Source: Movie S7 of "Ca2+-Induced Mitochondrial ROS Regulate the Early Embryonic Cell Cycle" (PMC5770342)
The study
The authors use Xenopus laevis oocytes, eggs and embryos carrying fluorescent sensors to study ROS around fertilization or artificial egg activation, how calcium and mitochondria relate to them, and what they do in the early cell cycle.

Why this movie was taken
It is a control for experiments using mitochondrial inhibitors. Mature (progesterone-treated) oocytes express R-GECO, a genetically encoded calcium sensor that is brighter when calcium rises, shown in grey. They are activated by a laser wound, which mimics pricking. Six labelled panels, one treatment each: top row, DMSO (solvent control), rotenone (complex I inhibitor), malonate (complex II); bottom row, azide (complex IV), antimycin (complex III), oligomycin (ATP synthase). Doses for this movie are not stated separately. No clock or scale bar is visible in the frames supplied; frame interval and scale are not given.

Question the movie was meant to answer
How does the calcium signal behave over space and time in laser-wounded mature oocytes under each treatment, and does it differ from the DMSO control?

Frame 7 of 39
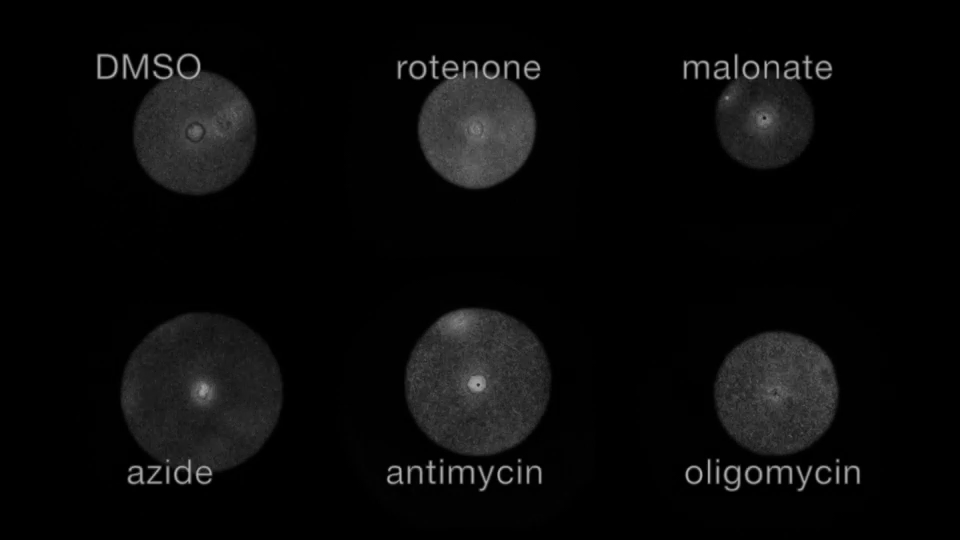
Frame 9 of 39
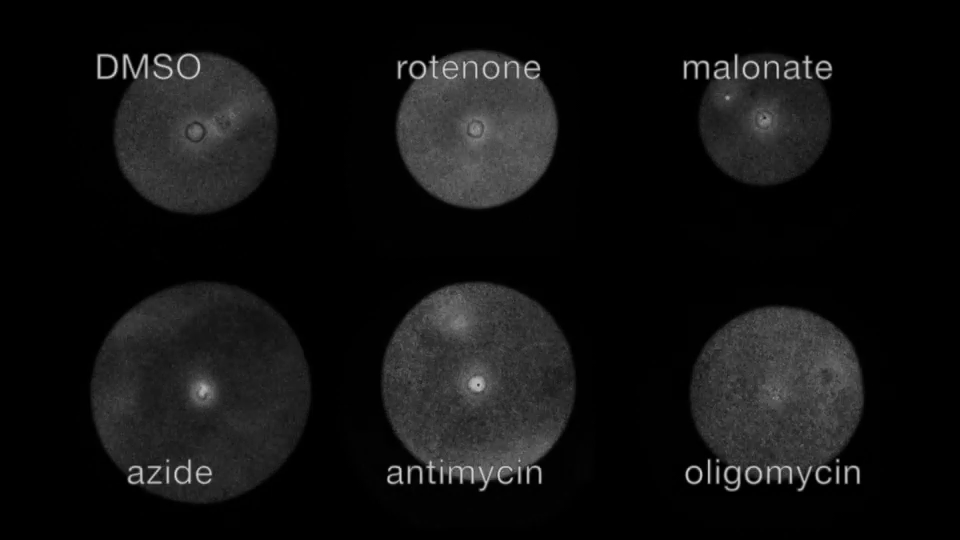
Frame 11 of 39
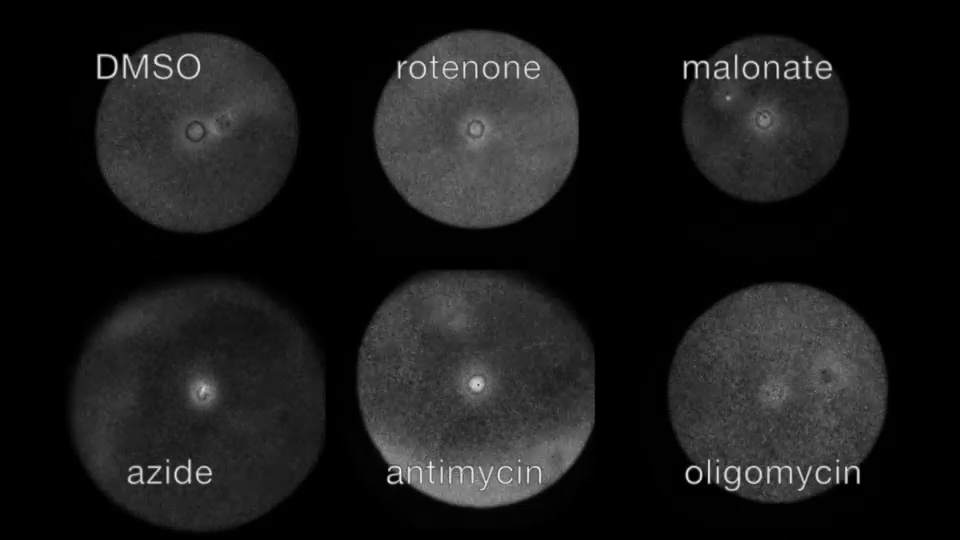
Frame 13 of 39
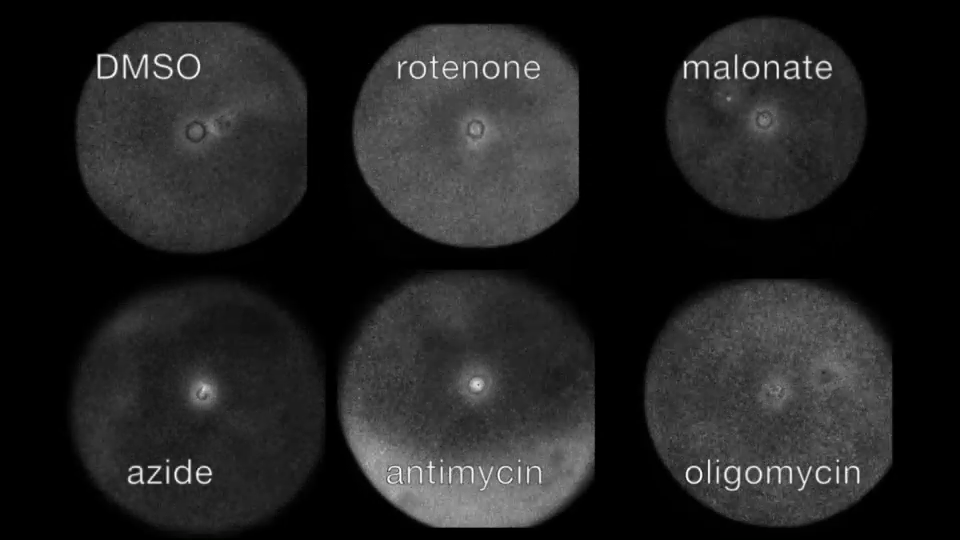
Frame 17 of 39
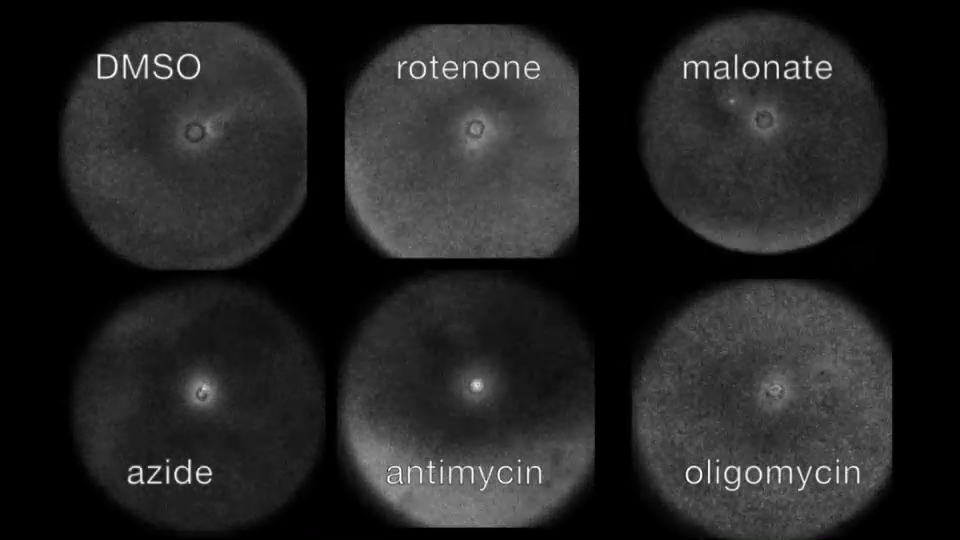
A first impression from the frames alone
A small surface mark and the late bright crescent lie on opposite sides of the oocyte in all four cells where both are visible. Seen: each of these oocytes has a local mark off the wound and a bright margin roughly on the opposite side. In antimycin and DMSO the mark and margin are almost diametrically opposed, in oligomycin nearly so, and in malonate they lie at a wide angle. The notes treat marks and crescents as separate features of single cells. Known: Xenopus oocytes have an animal-vegetal axis, maturation leaves a pale spot near the animal pole where the meiotic spindle anchors, and the activation contraction pulls pigmented cortex toward that pole. Inference: the mark may show the animal pole and the crescent the paler equatorial side. One axis would then explain the crescents in every panel, DMSO included, without a drug effect. Alternatives are RNA injection scars, whose position relative to the axis could also be consistent because of how oocytes are held, or chance with four cells. The marks also look different (bright in malonate and antimycin, partly dark in DMSO and oligomycin), so they may not all be the same structure.

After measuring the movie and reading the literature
Spots and bright rims lie roughly opposite
In four of four marked frog oocytes in this movie a small mark and a bright rim lie on roughly opposite sides, but only some of five other marked cells agree and chance pairing is not excluded; both features can often be seen faintly ahead of the calcium wave, so they probably belong to the cell's existing surface rather than to a drug.

The first reader saw a small mark and a late bright rim on opposite sides of four oocytes and suggested they reveal the animal-vegetal axis.

The evidence against a firm alignment comes first. Shuffling which mark goes with which crescent among the four cells places the true pairing 2nd of 24 (p about 0.08, hand arithmetic on a check angles). Marks lean to the upper half of the image and crescents to the left or lower half, so about half of the apparent opposition would arise without any within-cell link. No brightfield image, DNA stain or record of injection site exists in the material opened, so the identity of the mark cannot be tested.

What is seen: in 4 of 4 main-movie cells with both features the separation exceeds 120 degrees (139, 146, 161 and 145). Random angles would do this with p=0.006, but marks were chosen by eye and the DMSO crescent direction is undetermined (143-217 degrees). Rotenone has a crescent without an identified mark; azide has no clean crescent.

In other movies agreement is mixed. The Movie S6 control gives 128 degrees. The Movie S5 control has two marks, at 171 and 87. The Movie S3 mature cell gives about 86. Movie S8 cannot test the pairing.

The more useful observation is timing. Marks exceed background before or at the start of the wave in 7 of 8 marked cells. Crescent areas look brighter ahead of the wave in 6 of 8 cells, but direction agrees within 10 degrees in only 4 of 8 and is well fitted in 2. The untreated Movie S8 control is clearest: a pre-wave rim four times brighter, at 259 degrees against 258 later. In the main movie, signals are near the compression floor and frame 2 may not be strictly unwounded. DMSO and oligomycin show no crescent beforehand. Slower decay at the crescent in malonate, oligomycin and rotenone leaves room for a real late calcium component; the Movie S8 control does not show it.

The polar-spot idea fits the paper's use of a white spot to select mature oocytes, but two marks in one cell, no link between mark eccentricity and crescent depth (Spearman 0.14, n=6), and movement of all six tracked marks toward the wound do not favour it. Injection scars fit as well.

The paper reports an unaffected wave as mean intensity only (Figure 3G). Animal-vegetal travel of the wave and hemisphere pigment are known. I judge existing cell geography likely (70%), the polar reading unproven (35%), and the crescents, present in three untreated controls, not drug-specific.

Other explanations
1. RNA injection scar as the mark (about 40%). For: all cells were injected; sharp points in a halo (malonate, mmc6 left, mmc7, MCUb), dark pits (DMSO, oligomycin), two marks in mmc6. Habitual animal-side injection would still give rough opposition to a pale margin. Against: nothing decisive; the injection site is not recorded.
2. Chance plus shared orientation bias or mark selection (about 35% for the alignment). For: shuffle p about 0.08 (hand arithmetic); mmc4; the mmc6 choice; new cells alone p=0.07 at best and 0.13 about the wound. Against: 6-cell V-test p=0.0009 (favourable mmc6 mark) or p=0.010 (unfavourable), but both exclude mmc4 and neither removes the orientation bias. A shuffle over all cells was not run (no analysis calls left).
3. Delayed or prolonged vegetal-side calcium (about 30% as a substantial contributor to the late crescent). For: half-decay later than mid-cell in malonate 32 v 29, oligomycin 37 v 25, rotenone 29 v 23; in mmc6 and mmc7 the crescent had not halved when mid-cell had; oligomycin's crescent was invisible before. Against: pre-wave brightness in several cells; the mmc9 crescent peaks earlier than mid-cell (14 v 19). DMSO and antimycin kinetics in a check used wrong directions and are discarded.
4. Drug effect (under 5% as the cause of crescents in general). Three untreated controls have them. Effects on crescent size are untested: one cell per drug.
5. Tilt, illumination or focus (about 15%). For: 5 of 7 stable crescent directions fall at 226-291 degrees. Against: oligomycin 176 and mmc6 72 do not.
These address different parts of the claim and do not sum to 100.

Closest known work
Nearest opened: PMC4227238 (passages): the fertilization Ca2+ wave travels animal to vegetal at about 10 microns/s, followed by cortical contraction. Same cell type and wave; differs in having no mark-to-crescent geometry and fertilization rather than laser wound.
PMC5770342 (source, opened): wave and animal-pole white spot both mentioned, not related to each other.
PMC12838665 (passages): dark animal, pale vegetal side; spindle moves to the animal pole. No R-GECO geometry in the passages read.
PMC6363413 (abstract only): more melanin lowers oocyte background fluorescence.
PMC3402422 (abstract only): activation by an NO donor rearranges pigment.
Left as new: only the measured, small-sample mark-to-crescent geometry and its visibility ahead of the wave in this data set. Six searches found no paper stating it; that is limited coverage, and the polarity and pigment effect are known.

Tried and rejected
Circle fit failed. Rim analyses in checks had label masks too low, so the DMSO direction near 130 degrees was a label artefact; replaced by a masked bump fit, which is still poor for DMSO and azide. Tilt geometry of a common pigment boundary: no correlation, implied boundary angles 59-97 degrees; weak test, since antimycin and mmc6 were sampled beside labels. Inward movement of the crescent edge: inconsistent. 'All panels have crescents': not supported. My earlier statement that DMSO is not diametric is withdrawn; its direction is undetermined.

